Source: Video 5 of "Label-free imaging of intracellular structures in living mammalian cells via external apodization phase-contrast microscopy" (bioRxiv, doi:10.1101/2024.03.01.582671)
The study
The authors use external apodization phase-contrast (ExAPC) microscopy, in which an apodized phase plate sits outside the objective lens, to film many structures inside living mammalian cells at once without staining, and test what the method can and cannot show in different cell types and cell behaviours.

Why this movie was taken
It is one of several long recordings of whole-cell behaviours. It shows cultured ZR75-1 human breast carcinoma cells, with no drug treatment stated. It is a single grey-scale ExAPC panel with no fluorescence channel; brightness reflects phase shifts of light passing through the cells, not a specific marker, and no structure is labelled in the frames. Whether any of these cells carry the dye used in a related co-culture experiment is not stated. 100x oil objective, 37°C, 5% CO2. 300 frames, 1 min apart, about 5 h; the clock at the top reads h:mm:ss.ms. Scale bar (bottom left) 10 µm.

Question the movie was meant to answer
How do neighbouring cells behave towards one another over several hours, and how well are their shapes and internal structures seen throughout?

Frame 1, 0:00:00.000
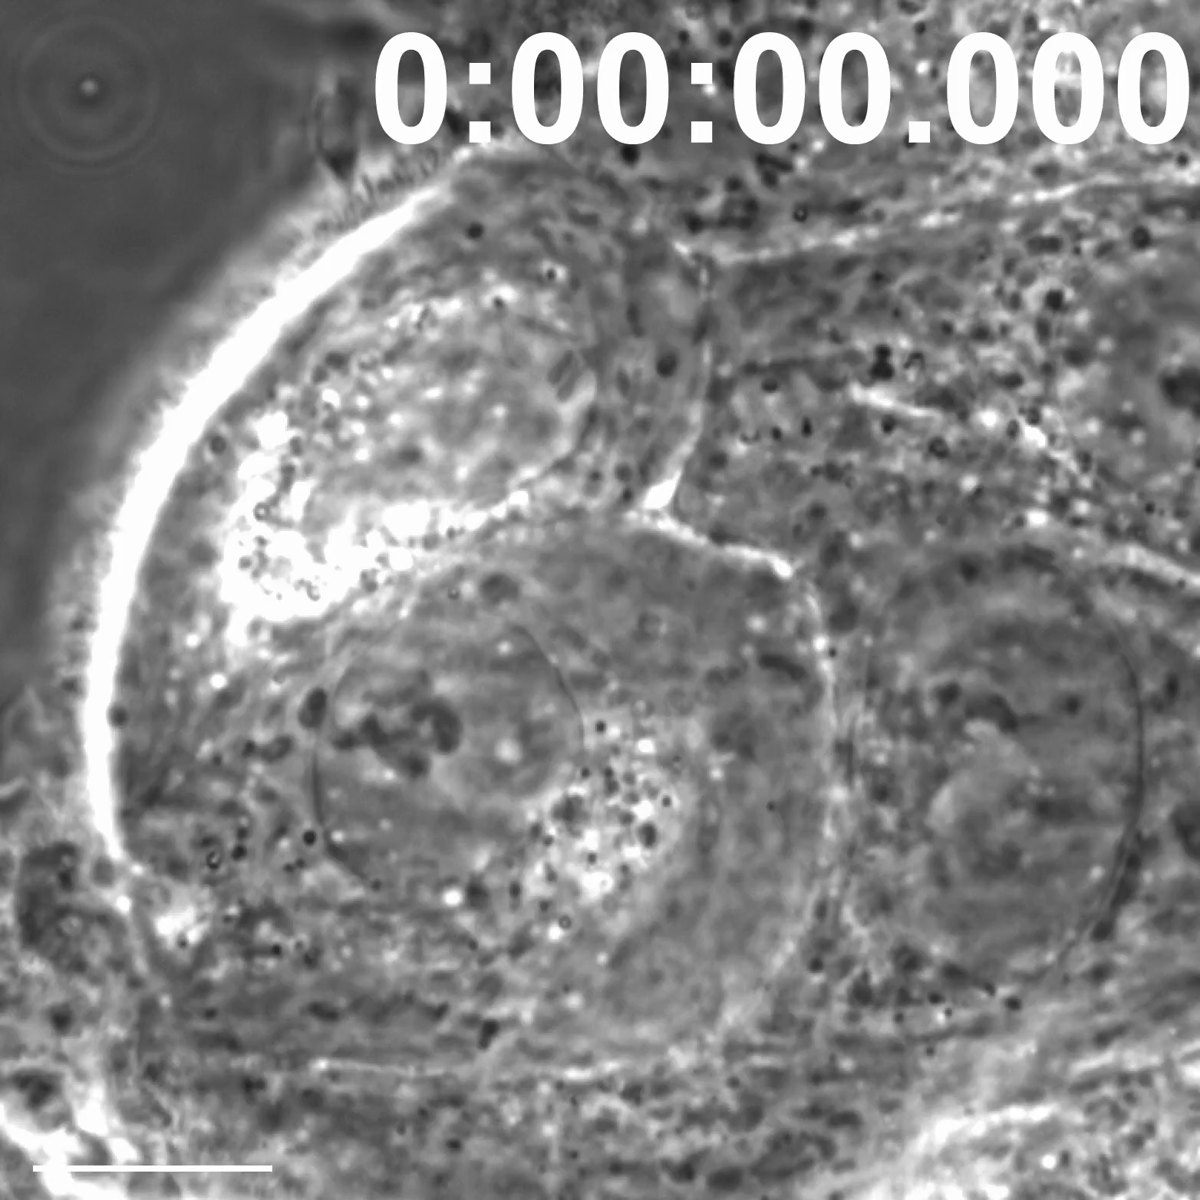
These are ZR75-1 cells, a luminal breast carcinoma line known from other work to keep epithelial habits: E-cadherin junctions hold the cells in compact islands, and cortical actomyosin sets how taut or rounded each cell is. Neighbours therefore pull on one another while adhesion resists, and the recording asks whether over 5 h they hold position, slide past, separate or even enclose one another, and whether their organelles stay visible throughout.

At the start the cells form a tightly packed island bordering open substrate. The central cell fits closely against its neighbours along thin, continuous borders that meet at multicellular corners. Its nucleus, about 11 µm across and in interphase, has a smooth envelope and dense, irregular bodies that are probably nucleoli. Beside it sits a cluster of granules and vesicles, likely lysosomes, endosomes and lipid droplets gathered near the centrosome.

The upper cell, at the free margin, packs many bright vesicles around a rounded region that is probably its nucleus. Its smooth, convex edge suggests a thick, tensed margin, although phase halo exaggerates the brightness there. A thin fringe with fine projections extends beyond it, so the margin still contacts the substrate. No cell appears mitotic or blebbing, and one frame cannot reveal movement.

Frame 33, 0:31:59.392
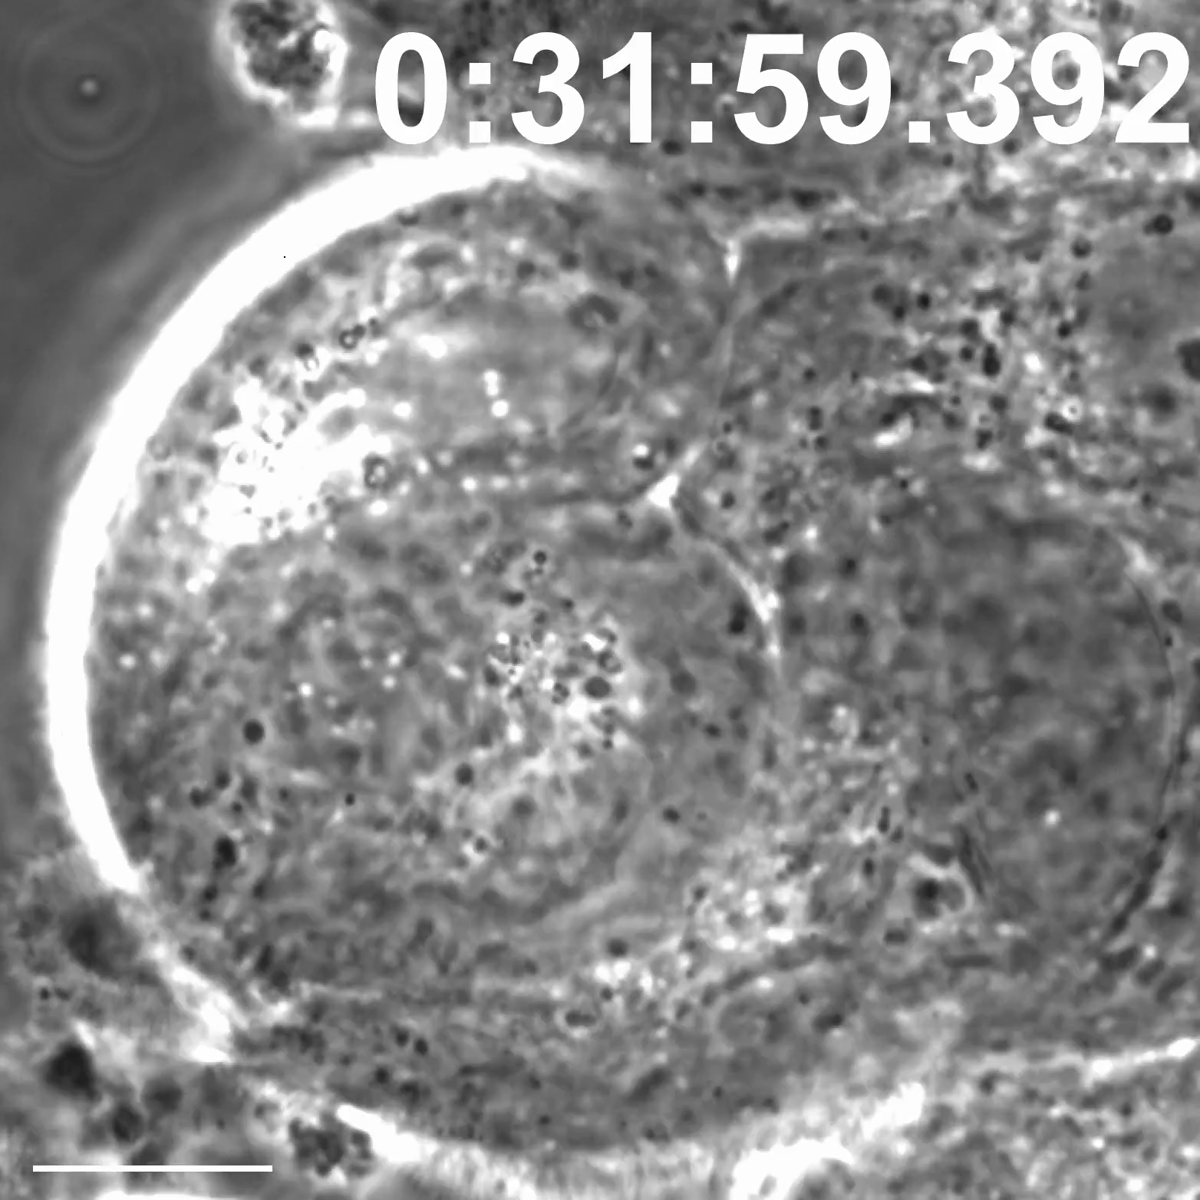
The island is rounding up as a unit while its junctions hold. The free margin bulges outward by roughly 2 µm, its thin fringe largely disappears, and its smooth steep edge extends around both ends; the lower side also becomes convex by 32 min. The change is gradual, fitting cortical actomyosin tension that outweighs substrate spreading, so the cells probably become taller as they lose their flat skirt.

Inside, the corner where the upper and central cells meet their neighbour stays closed, while the central cell's border with that neighbour bows inward by about 2 µm. The upper cell's vesicle cluster is displaced toward the free margin and the central cell's granules move over the former nuclear region.

The central nucleus's envelope and nucleoli fade between about 16 and 27 min. The neighbour's nucleoli blur too, so thickening through the focal plane is likely, but entry into mitosis stays open: condensed chromosomes are not seen, yet they are faint even in a dividing HeLa cell filmed with this method, where envelope and nucleoli also vanish first. A granular, rounded body, origin unknown, arrives beside the island by 27 min.

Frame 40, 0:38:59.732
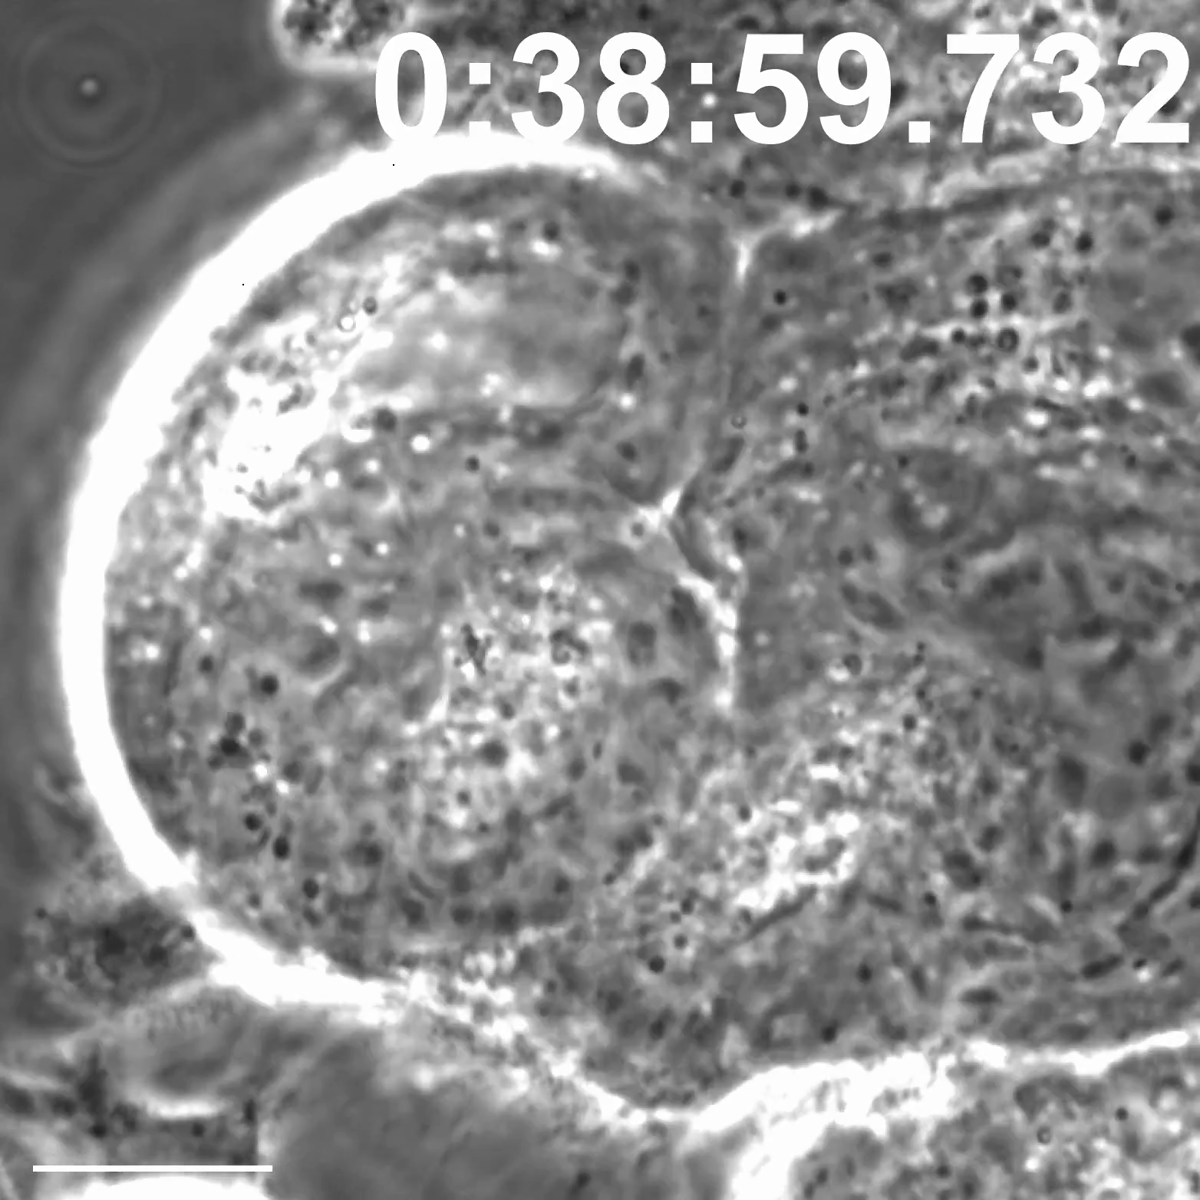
The island keeps contracting, and now its lower flank pulls in too. Between about 34 and 36 min the margin there draws away from the cells below, then keeps retreating, by roughly 5 to 6 µm in all along much of it. It leaves an indentation with exposed substrate, while the steep, rounded edge extends further around the island. The outer free margin behaves unevenly: its lower part recedes by about 0.5 to 1 µm, next to the withdrawing flank, while its upper part holds its position, so the earlier bulging has stopped. Cortical tension probably outweighs substrate adhesion, although active withdrawal by the lower cells could contribute.

The three-cell corner holds, but the central cell's border with its neighbour shifts inward by about 2 µm. In the last two minutes it turns from a smooth arc into a brighter, kinked line, perhaps a narrow cleft opening under load, or a tilted membrane entering focus.

The neighbour's smooth nuclear outline gives way to curved, ridge-like texture, probably folded surface or cytoplasm crossing the focal plane. The upper cell's probable nucleus stays recognisable, and no condensed chromosomes appear, so mitosis remains unsupported.

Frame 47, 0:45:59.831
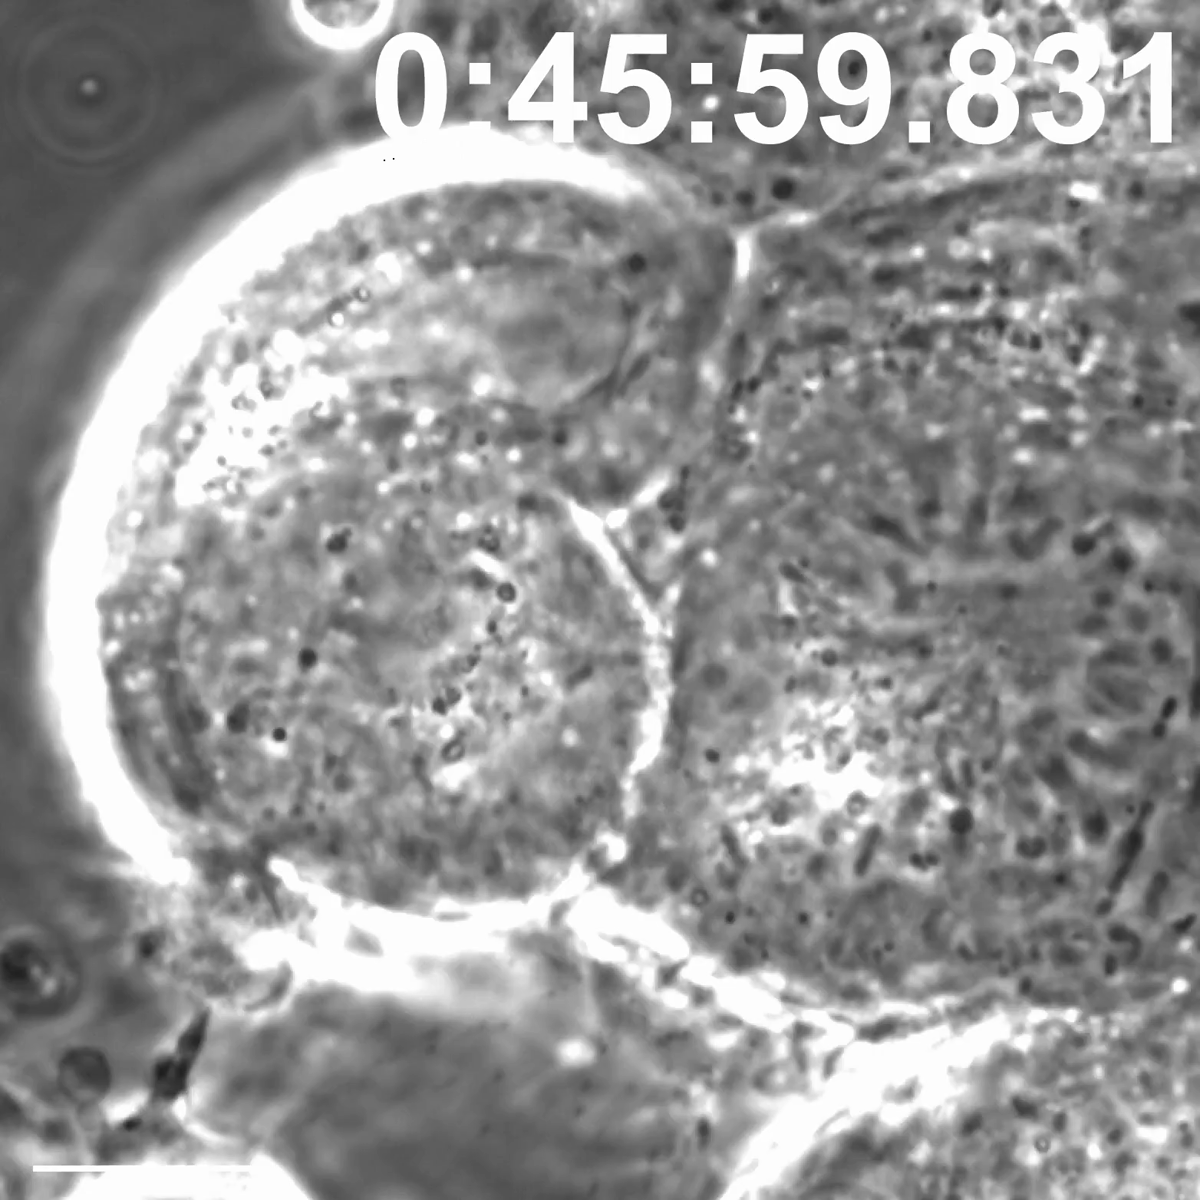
The central cell is now rounding up individually within the contracting island, so "rounding as a unit" no longer describes the whole process. From about 40 min its border with the large neighbour can be followed down to the lower margin, and it then brightens into a continuous arc ending at a sharp notch. There the margin has retreated by roughly 7 µm, exposing more space between the island and the cells below. Cortical tension probably shortens this contact, and the bright arc may be a widening cleft, though a border turning steeper would also brighten.

The upper cell now looks like a cap: its probable nucleus is an oval pressed toward the free margin, and a thin cytoplasmic crescent, likely its own, continues down the central cell's outer flank. This raises the possibility of early cell-in-cell invasion (entosis), driven in other epithelial cells by the inner cell's adhesion and contractility. The central cell remains exposed below, however, so enclosure is not shown. Mitotic rounding is an alternative, but no chromosomes are evident.

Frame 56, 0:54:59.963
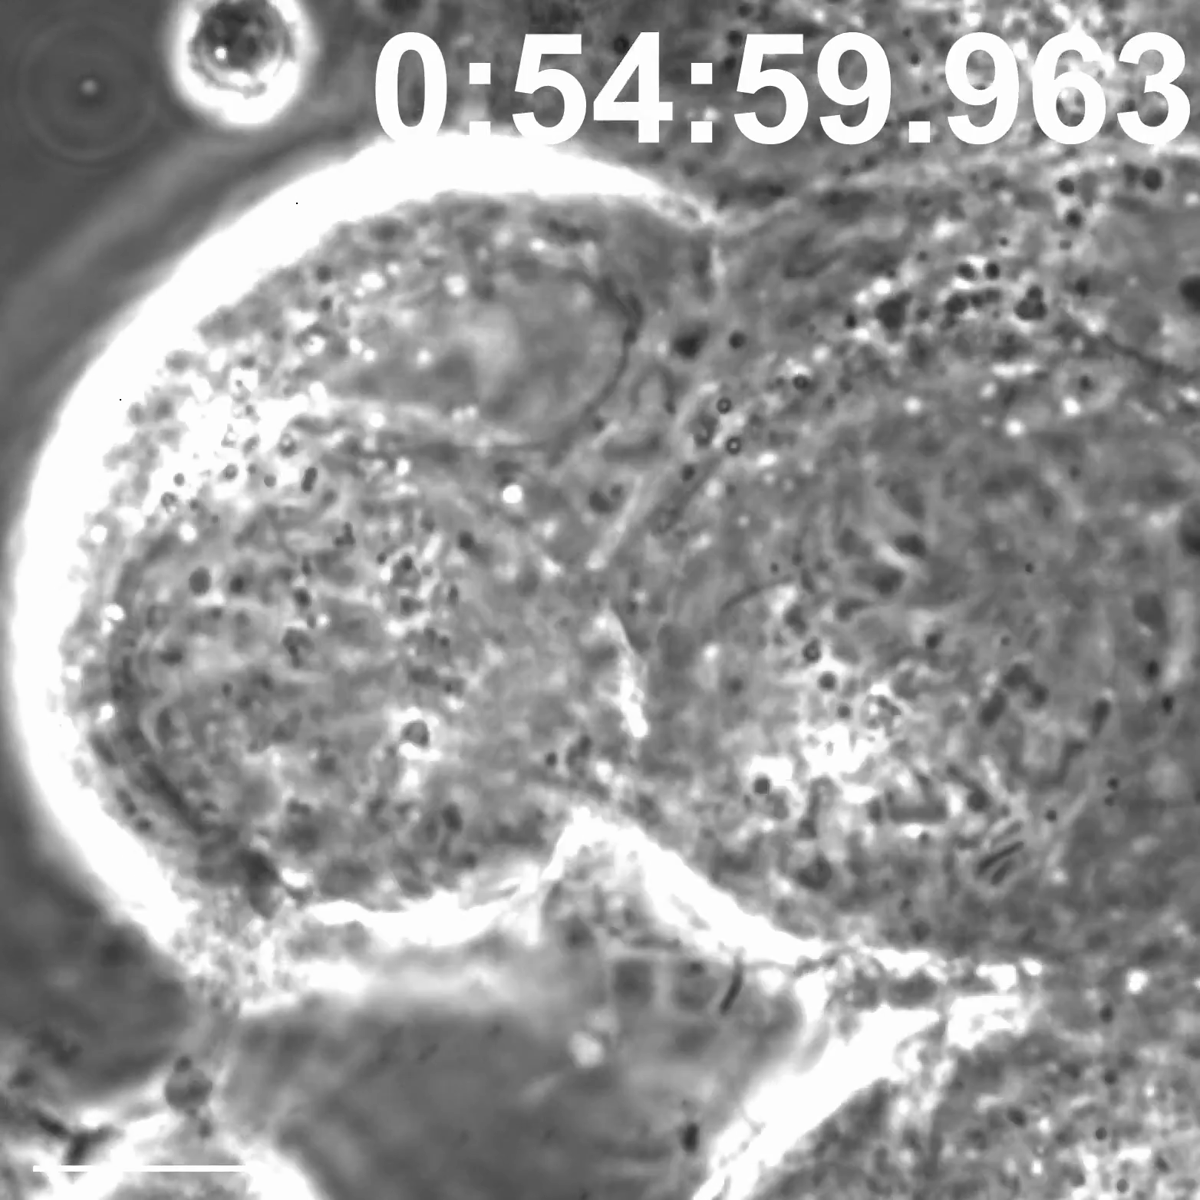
The central cell and its large neighbour change how they meet: the bright arc between them, continuous until about 50 min, breaks up from its lower end and then its upper end, leaving one short segment by 55 min. A cleft widening under tension should have stayed open, so that reading weakens. The membranes have probably pressed back together, or tilted until one cell overlaps the other; fusion cannot be inferred, and a focal shift may contribute.

Contraction has not ended, because the notch where these cells reach the lower margin retreats steadily by another 3 µm or so. Granular cytoplasm, probably a thin sheet of the lower cell, is visible beneath it. Meanwhile the island's outer flank bulges outward by about 1.5 µm, suggesting that cytoplasm is being redistributed.

The upper cell keeps its oval nucleus and probable flank crescent, but the central cell remains exposed below, so enclosure has not advanced. Its granules disperse without visible chromosomes, giving mitosis no new support.

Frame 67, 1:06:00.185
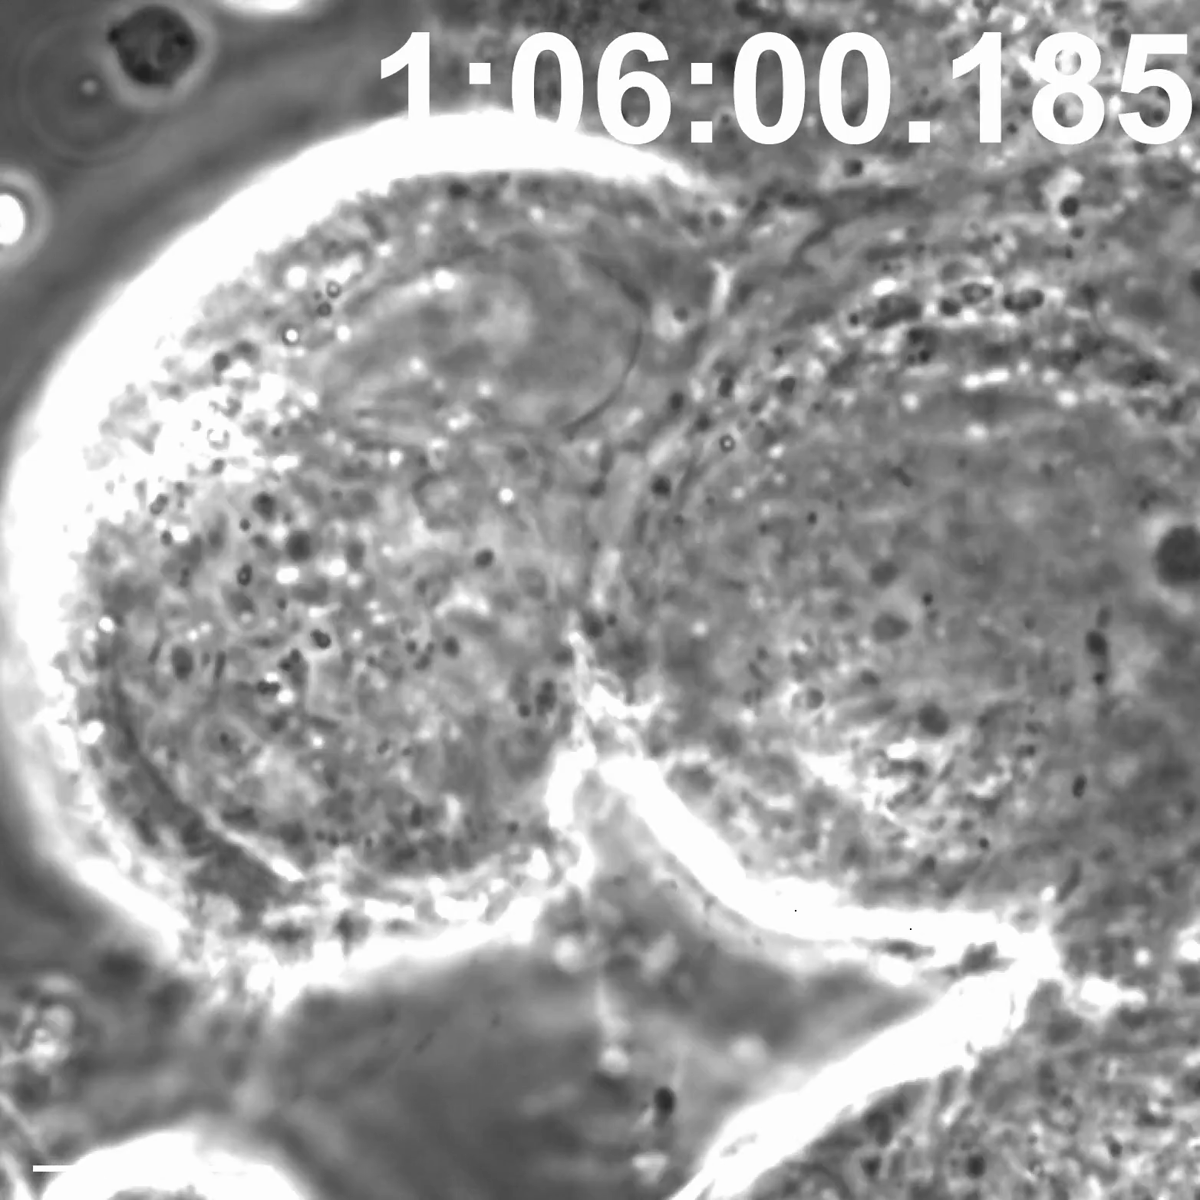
The large neighbour is now peeling away from the cell below it, so rounding has spread beyond the central cell. Its underside becomes a smooth, steep arc, and the gap at its lower contact lengthens by roughly 6 to 8 µm, progressively from about 59 min. Bright, irregular material gathers at the retreating contact, perhaps small blebs or crumpled membrane. Cortical tension probably overcomes adhesion there, though pulling by the lower cell could help.

The notch deepens by another 2 to 3 µm while the central cell's lower side bulges outward by about 1.5 µm, giving two rounded lobes. Their shared border becomes traceable again from the notch toward the upper corner by 64 min, so its earlier fading was probably tilt or focus, not lost separation.

Granules in the large neighbour now arc around a smoother region, possibly its nucleus or an organelle-poor zone. The upper cell keeps its oval nucleus and the flank crescent persists, but the central cell stays exposed below: enclosure has not progressed.

